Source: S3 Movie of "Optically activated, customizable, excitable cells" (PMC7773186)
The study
The authors build synthetic excitable cells from cultured HEK293 cells, using BacMam viruses to deliver the components, as a platform for screening fluorescent calcium and voltage sensors. A pulse of blue light (typically 20 ms) activates bPAC, an enzyme that makes cAMP, which is meant to act on a cAMP-gated channel.

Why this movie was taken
It shows the version called Kuhl-HKNaCx, in which the cAMP-gated channel is human HCN2, together with bPAC, the potassium channel Kir2.1, the bacterial sodium channel NavD and the gap-junction protein connexin-43. A companion movie shows cells with the CNG channel instead. Single greyscale panel, widefield; the signal is presumably the red calcium sensor R-GECO1 (excited at 561 nm, brighter when calcium rises), though the caption does not name it. The printed clock runs from 00:00 to 05:59, read as min:s, so about 2 s per frame over 180 frames. The time of the blue-light pulse is not given for this movie. Scale bar 15 µm.

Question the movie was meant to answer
How is the fluorescence activity of these cells arranged in space and time across the field?

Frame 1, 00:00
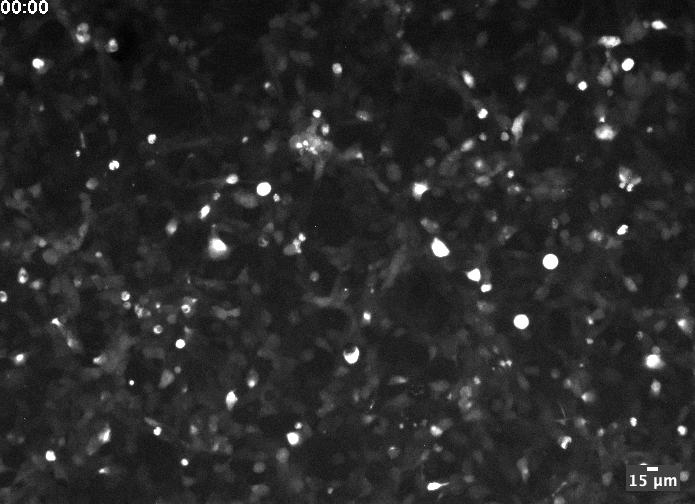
These HEK293 cells, normally electrically quiet, have been rebuilt to fire. Kir2.1 should hold them at a negative resting potential, where HCN2, a channel opened by hyperpolarization, can pass a depolarizing, mostly sodium current. bPAC makes cAMP in blue light, and cAMP binding lets HCN2 open faster and at less negative voltages. If that current outweighs Kir2.1, NavD should open and produce a regenerative spike, which connexin-43 junctions could pass to neighbours. The movie asks whether the resulting activity is isolated, local or a travelling wave. The signal, presumably R-GECO1, reports calcium rather than voltage. HCN2 carries little calcium, so any rise would probably need another route, such as endogenous calcium channels or internal stores.

At this moment most of the layer looks quiet: the flattened, crowded cells are dim, consistent with low resting calcium, and no patch or front of neighbouring cells is lit together. Scattered rounded cells are very bright. They are probably stressed or dying cells with high calcium, or cells packed with sensor, rather than cells caught firing, but one frame cannot separate these. Brightness among the dim cells also varies, perhaps because viral delivery gave each a different sensor dose. It remains unknown whether light has already been delivered.

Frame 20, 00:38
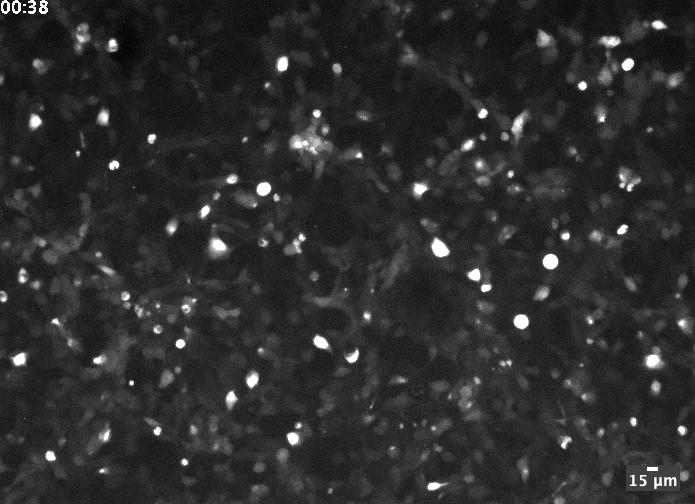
Individual cells are now entering a high-calcium state one at a time, without recruiting their neighbours. At least half a dozen scattered cells go from dim to bright at different moments, one by about 12 s, several by 20 s and others later, while the cells around them stay dim. There is no front, so this interval gives no sign that connexin-43 is spreading activity. Excitability may be patchy because each cell needs enough of several viruses.

Cells that switch on early are still bright at 38 s. That far outlasts a single sodium spike, so calcium is probably held up by sustained depolarization, repeated spikes blurred by slow calcium clearance, or store release; calcium alone cannot show which. Spontaneous calcium activity unrelated to HCN2 is also possible.

A few initially bright cells have dimmed, so my first note was too quick to doubt that any were caught active. The brightest round cells remain unchanged, still consistent with stress or death.

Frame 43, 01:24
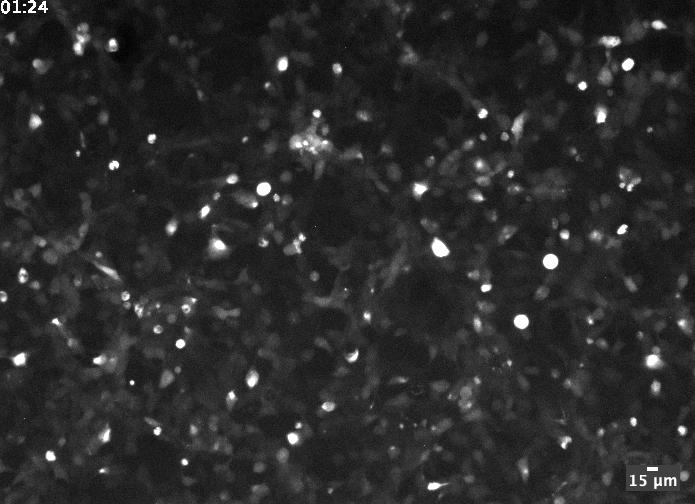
The high-calcium state is reversible: several lit cells now return to baseline while others start, so activity turns over cell by cell. An elongated cell below the centre of the field stays bright until about 01:00, fades over the next 16 s or so and is dim by 01:24. A compact cell right of centre declines over a similar period, while the bright cell touching it does not change. Recovery argues against death or heavy sensor loading in these cells.

R-GECO1 in other work releases calcium within about a second, so the slow fall probably reflects influx or store release tapering off while pumps clear the cytosol.

Meanwhile other scattered cells brighten at different times, some by 00:46, others only by about 01:16 to 01:24, and one rises and falls back within roughly 20–30 s. Such staggered timing suggests independent local triggers, but does not separate HCN2-driven firing from spontaneous store release. Connexin-43 still produces no visible spread. The brightest round cells remain constant.

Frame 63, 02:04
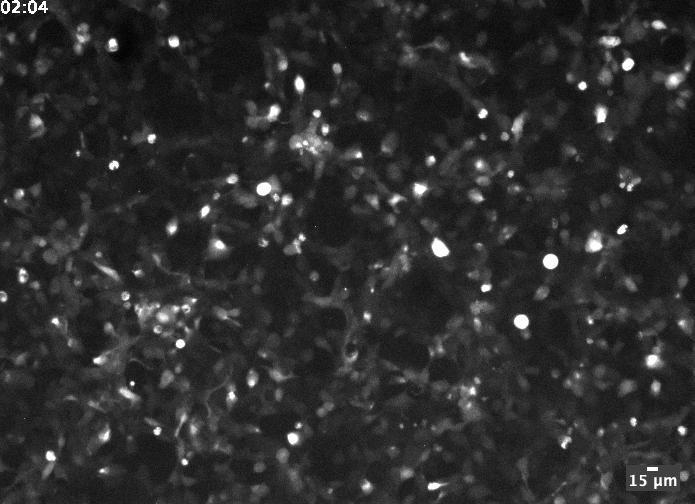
The layer has abruptly switched from cell-by-cell activity to a coordinated calcium rise, and its probable trigger is visible. Until 01:58 the old pattern continues: a few cells fade, and one beside the central cluster brightens by about 01:44 and stays lit. At 02:00 dim cells across the whole field brighten together by about 6%, the brightest ones dip slightly, and by 02:02 the layer is back to baseline. That is how R-GECO1 should react to a blue pulse: in other work blue light briefly brightens calcium-free sensor and dims calcium-bound sensor, relaxing within about a second (PMC3586699). So the flash probably marks the pulse rather than calcium.

Calcium itself rises next. Between 02:02 and 02:04 dozens of previously dim cells become bright across widely separated areas, most densely at lower left, including flattened cells whose thin processes now show. A delay of 2–4 s fits bPAC making cAMP, HCN2 opening more readily and NavD spikes following, with calcium rising secondarily. The movie does not report any of these steps, and electrical spread through connexin-43 could still recruit neighbours; no origin or direction is resolved.

Independent triggers therefore explain only the earlier activity.

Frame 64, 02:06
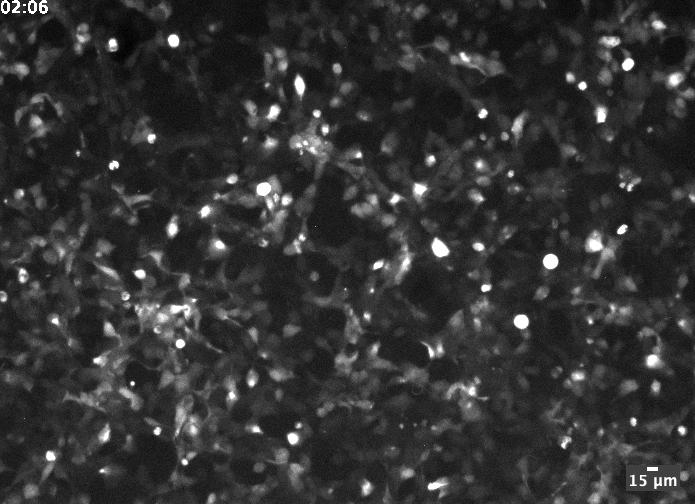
The coordinated calcium rise is accelerating, with two to three times as many cells starting in these 2 s as by 02:04. Flattened cells barely visible at 02:04 now show their bodies and processes: around the lower-left cluster, beside the bright round cell left of centre, along the strand below centre, and near the upper-left and lower-right edges. So recruitment was far from complete at 02:04.

New responders lie most of the way across a field nearly 1 mm wide, with no resolved front. A single calcium wave carried by messenger diffusion, typically tens of µm per second in other cells, would be too slow. A shared trigger, probably the blue pulse at 02:00 acting through bPAC and HCN2, explains such scattered onsets. Electrical spread through connexin-43 driven by NavD spikes could still contribute, because 2 s sampling cannot separate the two.

Dim cells remain among responders, and the response is patchy. Cells probably differ in channel dose, coupling or calcium route, so they reach threshold at different times or not at all.

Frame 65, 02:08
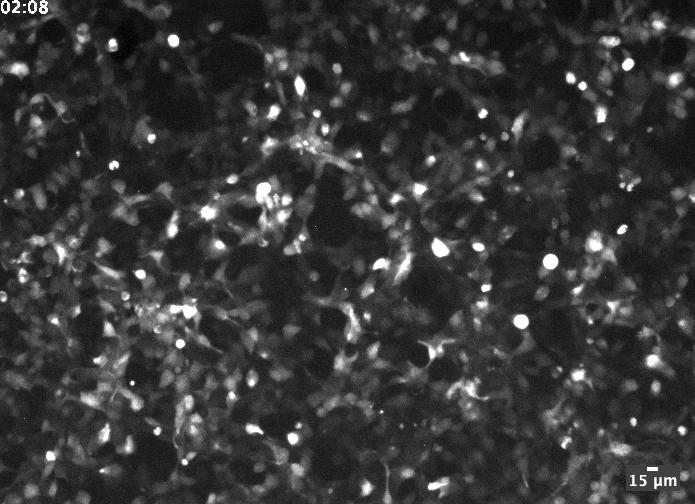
The layer is still recruiting cells, so the coordinated response is a spread of onsets over at least 4 s rather than one synchronous spike. New responders include cells below the bright round cell left of centre, a long cell leaving the upper-central cluster, a group near the left edge, and a branched cell below and right of centre whose processes now fill with signal. Cells in the lower-left cluster and the strand below centre climb further, while a few early responders, including one right of centre, already look dimmer.

In engineered excitable fibroblast sheets, spikes travel at about 3.6 cm/s (PMC5071848) and would cross this field in well under a second. One well-coupled connexin-43 wave therefore fits poorly. Probably a shared trigger, perhaps bPAC's cAMP acting on HCN2, brings cells to threshold after different delays. Newcomers appear no closer to lit cells than chance would place them, so connexin-43 is not obviously choosing who fires next. Staggered onsets, lasting seconds after the flash at 02:00 had gone, also weigh against direct blue-light brightening of R-GECO1.

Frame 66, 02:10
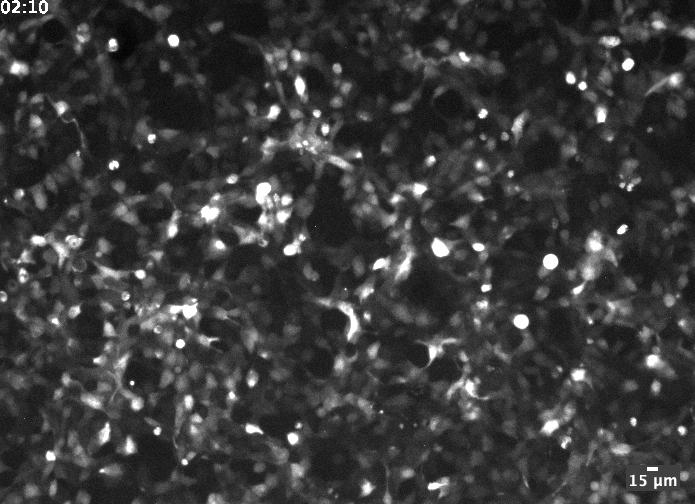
The coordinated response now includes cells recovering while others are still joining, so activity is again turning over cell by cell, but with many more cells involved than before 02:00. Within 2 s, a cell near the lower right goes from dim to very bright, an elongated cell near the upper right edge fills along its process, and the curved cell below centre climbs further. Over the same interval, the long cell beside the lower-left cluster and a thin process near the bottom edge fade, while the branched cell right of centre stays lit.

The rapid falls suggest brief calcium pulses in some cells, unlike the earlier plateaus of tens of seconds. bPAC-made cAMP usually outlasts its light pulse by many seconds, so if it is the trigger, recovery probably depends on each cell's Kir2.1 repolarization, calcium-source shutoff and pumps. New onsets remain scattered with no advancing front, which still favours varied delays over one connexin-43-coupled wave. Store release remains possible.

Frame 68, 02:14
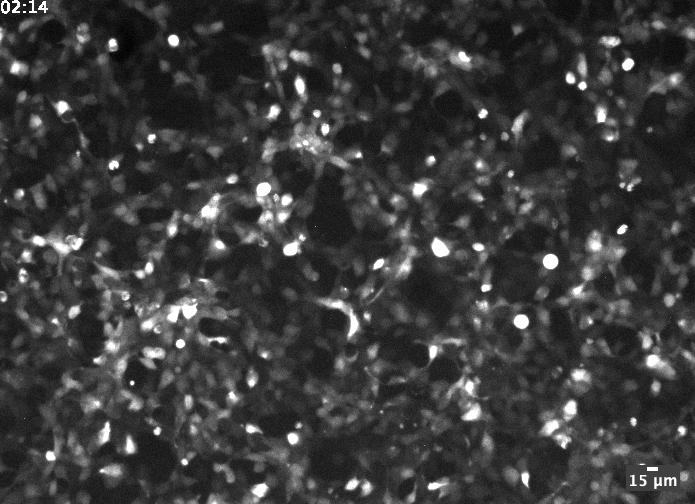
The coordinated response is now sustained by turnover: cells that fired early are recovering while others begin, so the layer stays active although its members change. The elongated cell near the upper right edge, which had filled by 02:10, is clearly dimmer by 02:14, and the branched cell right of centre loses signal along its processes while its body stays bright. The curved cell below centre holds its plateau, so neighbouring routes to recovery differ in speed, perhaps through different Kir2.1 levels, calcium sources or pump capacity.

New onsets cluster in the lower-left group, where a cell beside the bright pair and several flattened cells above and below it brighten over these 4 s. Others appear separately near the bottom edge and at lower right. Local clustering fits some connexin-43 coupling, but also neighbours sharing a similar viral dose. No front leaves the group. Onsets now span about 10 s, longer than a brief light pulse, so lingering cAMP acting on HCN2 could be bringing cells to threshold late, though store release remains possible.

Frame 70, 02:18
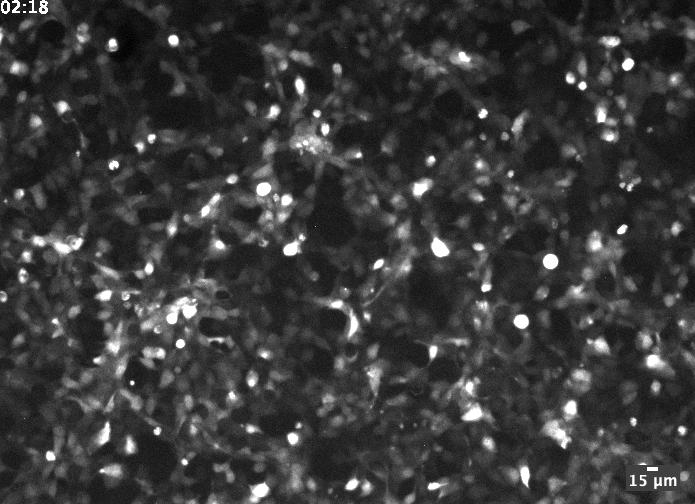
Recovery is now more prominent than recruitment in several groups, although late cells are still starting. The cluster beneath the bright round cell left of centre dims, as do a cell at the junction of the strand on the right and one in the lower-right group, all within about 4 s. The curved cell below centre, which had held its plateau, begins to lose signal along its upper arm. Falls this quick suggest that calcium entry or release has largely stopped in these cells, leaving pumps to clear the cytosol.

Two new responders, a compact cell toward the right edge and a tapered cell below centre, rise stepwise through 02:16 to 02:18. They are far apart and neither recruits a visible ring of neighbours, which again favours individual delays over connexin-43 conduction. Onsets now span about 14 s, and cells still start roughly ten times as often as before 02:00, so this is more than a return to background activity. Lingering cAMP acting on HCN2 would fit: currents evoked by bPAC in neurons take about 10 s to halve (PMC8522238).

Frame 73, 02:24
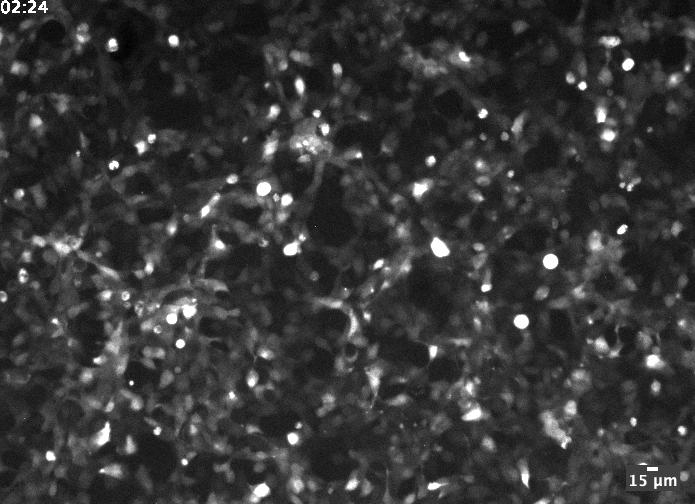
Recovery now dominates as calcium falls through much of the lower-left group: the strand near the left edge, the paired cells below the bright cluster and the small branched cell beside them all fade stepwise over these 6 s. The curved cell below centre also loses most of its plateau, so even slow responders are now clearing calcium, presumably because entry or release has shut down and pumps are catching up.

Some cells are still starting. A flattened cell just above the lower-left cluster and the process rising from it brighten by 02:22, as does a long process leaving the upper-central cluster. By 02:24 a branched cell near the lower right also shows its curved processes. The process at the upper-central cluster may belong to the cell that responded at 02:08; if so, cells can fire again, as oscillating store release or repeated HCN2-driven depolarization would allow. Fading and rising cells sit side by side without a front, so strong, uniform connexin-43 coupling still looks unlikely.

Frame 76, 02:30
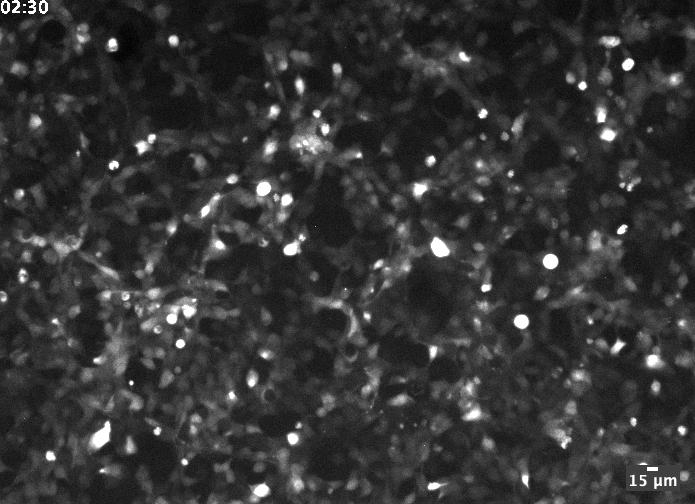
The coordinated response is winding down toward sparse, cell-by-cell activity, as calcium clears faster than new cells join. The tapered cell below centre, the large cell in the lower-right group, several cells along the bottom edge and the process below the upper-central cluster all fade, while the curved cell below centre still keeps some signal. Late onsets remain scattered: a cell near the lower-left edge brightens strongly by 02:28, as do a long process left of the lower-left cluster and a flattened cell left of the upper-central cluster. No front links them. Cells still start about five times as often as before 02:00, so late cAMP–HCN2 drive probably adds to whatever spontaneous store release continues.

The branched cell at lower right withdraws its thin processes into a compact, very bright body within about 4 s. Actomyosin contraction triggered by calcium, or recoil after losing adhesion, would both do this. Because a thicker cell looks brighter in widefield, only part of its brightening need be calcium.

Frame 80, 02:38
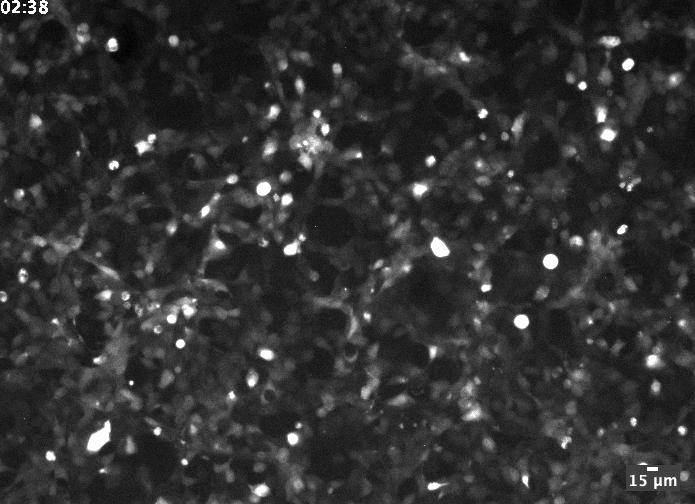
The layer continues its return to sparse, asynchronous activity, with calcium clearing in more cells than are newly rising. The cell near the left edge and the process running to the lower-left cluster fade, and the curved cell below centre loses a little more signal. The cell at lower left that fired by 02:28 stays bright, so slow and fast recoveries still coexist.

Late responders remain isolated. A compact cell below and right of the lower-left cluster climbs steadily over these 8 s without visibly recruiting its neighbours, and another just beneath the upper-central cluster brightens by 02:38. A slow climb fits calcium accumulating from repeated firing or gradual release better than one brief NavD spike, though calcium alone cannot settle this.

The compact lower-right cell fades within about 6 s and is nearly lost by 02:38, keeping the same wedge-shaped outline as it dims. That points to calcium recovery rather than relaxation, lysis or drift out of focus, so the earlier brightening was largely a calcium rise that accompanied the withdrawal of its processes.

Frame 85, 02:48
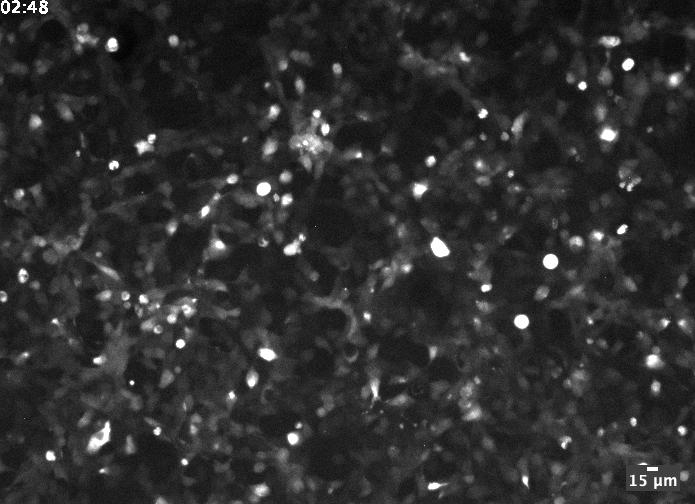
The layer is settling further into sparse, cell-by-cell activity, with calcium clearing from the remaining responders while a few cells still start independently. The large cell at lower left, probably the one that rose by 02:28, holds its plateau until about 02:44 and is now beginning to lose it, one end first, so even a rise lasting many seconds can reverse. A cell near the upper right edge dims, the strand on the right loses its process, and the curved cell below centre fades a little more. These unequal recoveries fit calcium entry or release ending at different times in each cell, with pumps then clearing the cytosol.

Late onsets remain scattered: a tapered cell below centre brightens at 02:46 to 02:48, as does a compact cell in the lower-left cluster, while another in that cluster dims. Neither recruits its neighbours, so connexin-43 spread is still not evident. More than 40 s after the coordinated rise, cells across the layer still start about four times as often as before 02:00. Residual cAMP acting on HCN2, or stores left sensitized by the response, would explain that excess; background activity alone would not.

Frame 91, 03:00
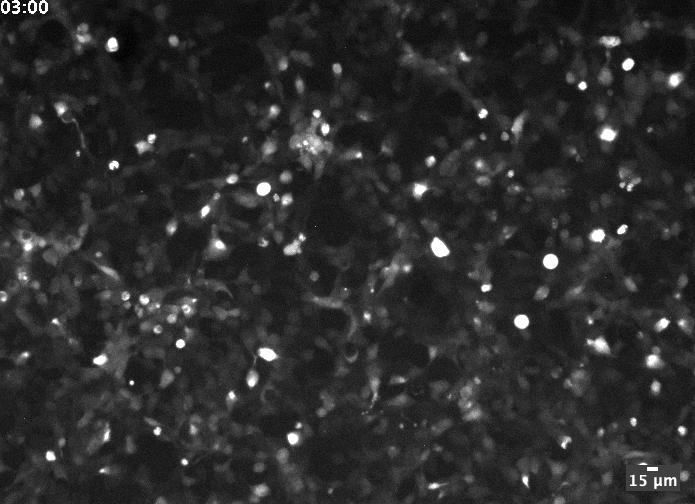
The layer remains in sparse, asynchronous activity, with onsets still two to three times as frequent as before 02:00, but one small group at the left edge now hints at local communication. There a bright rounded cell brightens further until 02:54, drops sharply between 02:56 and 02:58, and starts to break into small bright bodies, as a failing cell would. A neighbour some 45 µm above lights as a small spot at 02:54, before that drop, and fills by 03:00; a ring-shaped cell on the other side glows faintly for a few seconds. Connexin-43 coupling could link them. So could ATP leaking from the failing cell, since HEK293 cells have purinergic receptors that trigger store release; coincidence is also possible.

Elsewhere, onsets still look independent. Single cells on the right brighten at about 02:54 and 02:56, and an upper-left cell fills along its thin process by 03:00. Calcium pulses differ in length: a cell right of the lower-left cluster flashes for about 4 s, while the tapered cell below centre fades after roughly 10 s and the large lower-left cell only now empties, by 02:54. Such spread fits cell-specific calcium sources and clearance.

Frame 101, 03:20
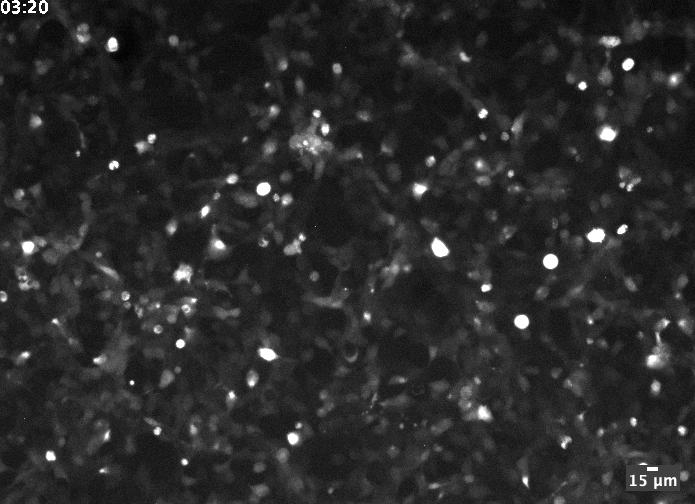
The layer remains in sparse, asynchronous activity, and the rate of new onsets has fallen back close to its level before 02:00, about one every 2 s. Near the right edge, one cell rises at 03:06, peaks around 03:10 and is nearly back to baseline by 03:20. Some 70–80 µm below it, a process joining two already bright cells fills by 03:14 and stays lit. That order and delay would fit a slow local signal, such as messengers passing through connexin-43 or released ATP, but no matching rise is seen in the cells between, so coincidence is equally plausible.

The left-edge group gains another member: a cell 35–40 µm from the fragmenting one flashes at 03:02 to 03:06, while the neighbour that lit earlier stays bright and the failing cell remains a cluster of small bodies. Three cells responding within about 50 µm and 10 s, with lags of several seconds, fit leaked ATP or a messenger crossing connexin-43, though nothing spreads farther.

The large cell to the left of the right-edge pair loses its calcium by 03:10. By 03:20, widely separated cells above the lower-left cluster and at lower right switch on without lighting their neighbours. More than a minute after the coordinated rise, individual triggers, probably spontaneous store release, explain this better than conducted firing.

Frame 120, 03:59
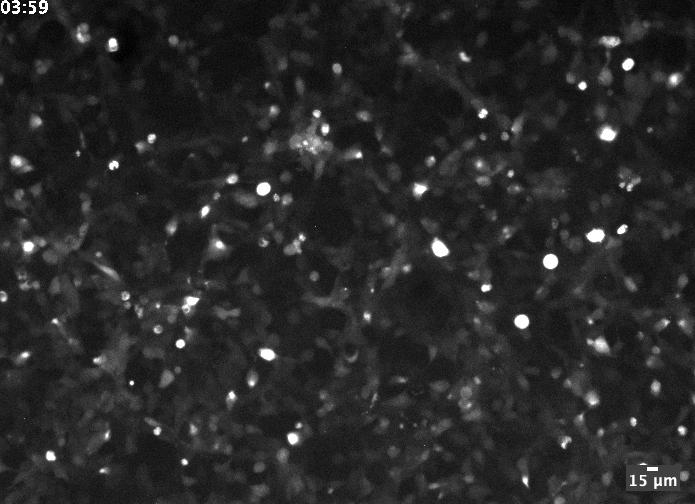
The layer remains in sparse, asynchronous activity, with calcium clearing from earlier responders as new cells start. Both cells that had switched on by 03:20, above the lower-left cluster and at lower right, return close to baseline by about 03:33 to 03:41, so their pulses last on the order of 10–20 s. A nearby lower-right cell is bright at 03:27 and largely dim by 03:33. By contrast, the joined pair near the right edge clears slowly: the process empties first and one body takes until about 03:53, perhaps because a thin process has more pump-bearing membrane for its volume.

New onsets include a cell in the lower-left cluster by 03:41, two cells on the right about 80 µm apart, and one near the left edge by 03:59. The lower right-hand cell builds gradually for some 20 s, which fits store release or repeated HCN2-driven depolarization better than a conducted NavD spike. The upper one rises within about 4 s at 03:53 to 03:57. It also pulsed near 02:20 and 03:00, so this is its third rise, and a repeating store-release cycle within that cell is a likelier cause than a signal from its slower neighbour.

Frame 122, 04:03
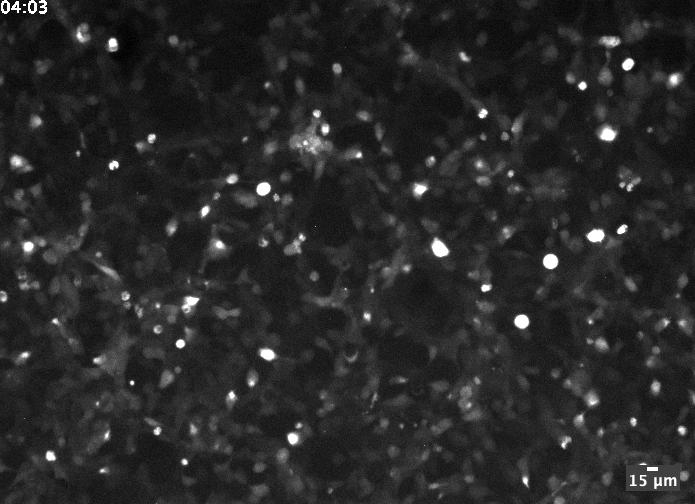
The layer probably receives a second blue pulse at 04:01, two minutes after the first. Dim cells across the whole field again brighten together for a single frame, by about 7%, while the brightest do not, and by 04:03 the layer is back to its earlier level. As at 02:00, that is the reaction expected of R-GECO1 to blue light rather than a calcium rise. No coordinated response has followed yet, but after the first flash cells also needed 2–4 s to start.

Meanwhile calcium is clearing from one of the two right-hand cells. The upper one peaks at 03:57, loses signal stepwise through 04:01 and is clearly dimmer by 04:03, whereas the lower one, about 80 µm away, dims only slightly. If a messenger or electrical signal through connexin-43 was holding both cells up together, their calcium would be expected to fall more nearly in step, so this weakens the idea of a continuing link.

The upper cell falls about as fast as it rose, which suggests that calcium entry or release stopped fairly abruptly, leaving pumps to clear the cytosol. Kir2.1 repolarization could end voltage-driven entry, but closure of store channels would look the same.

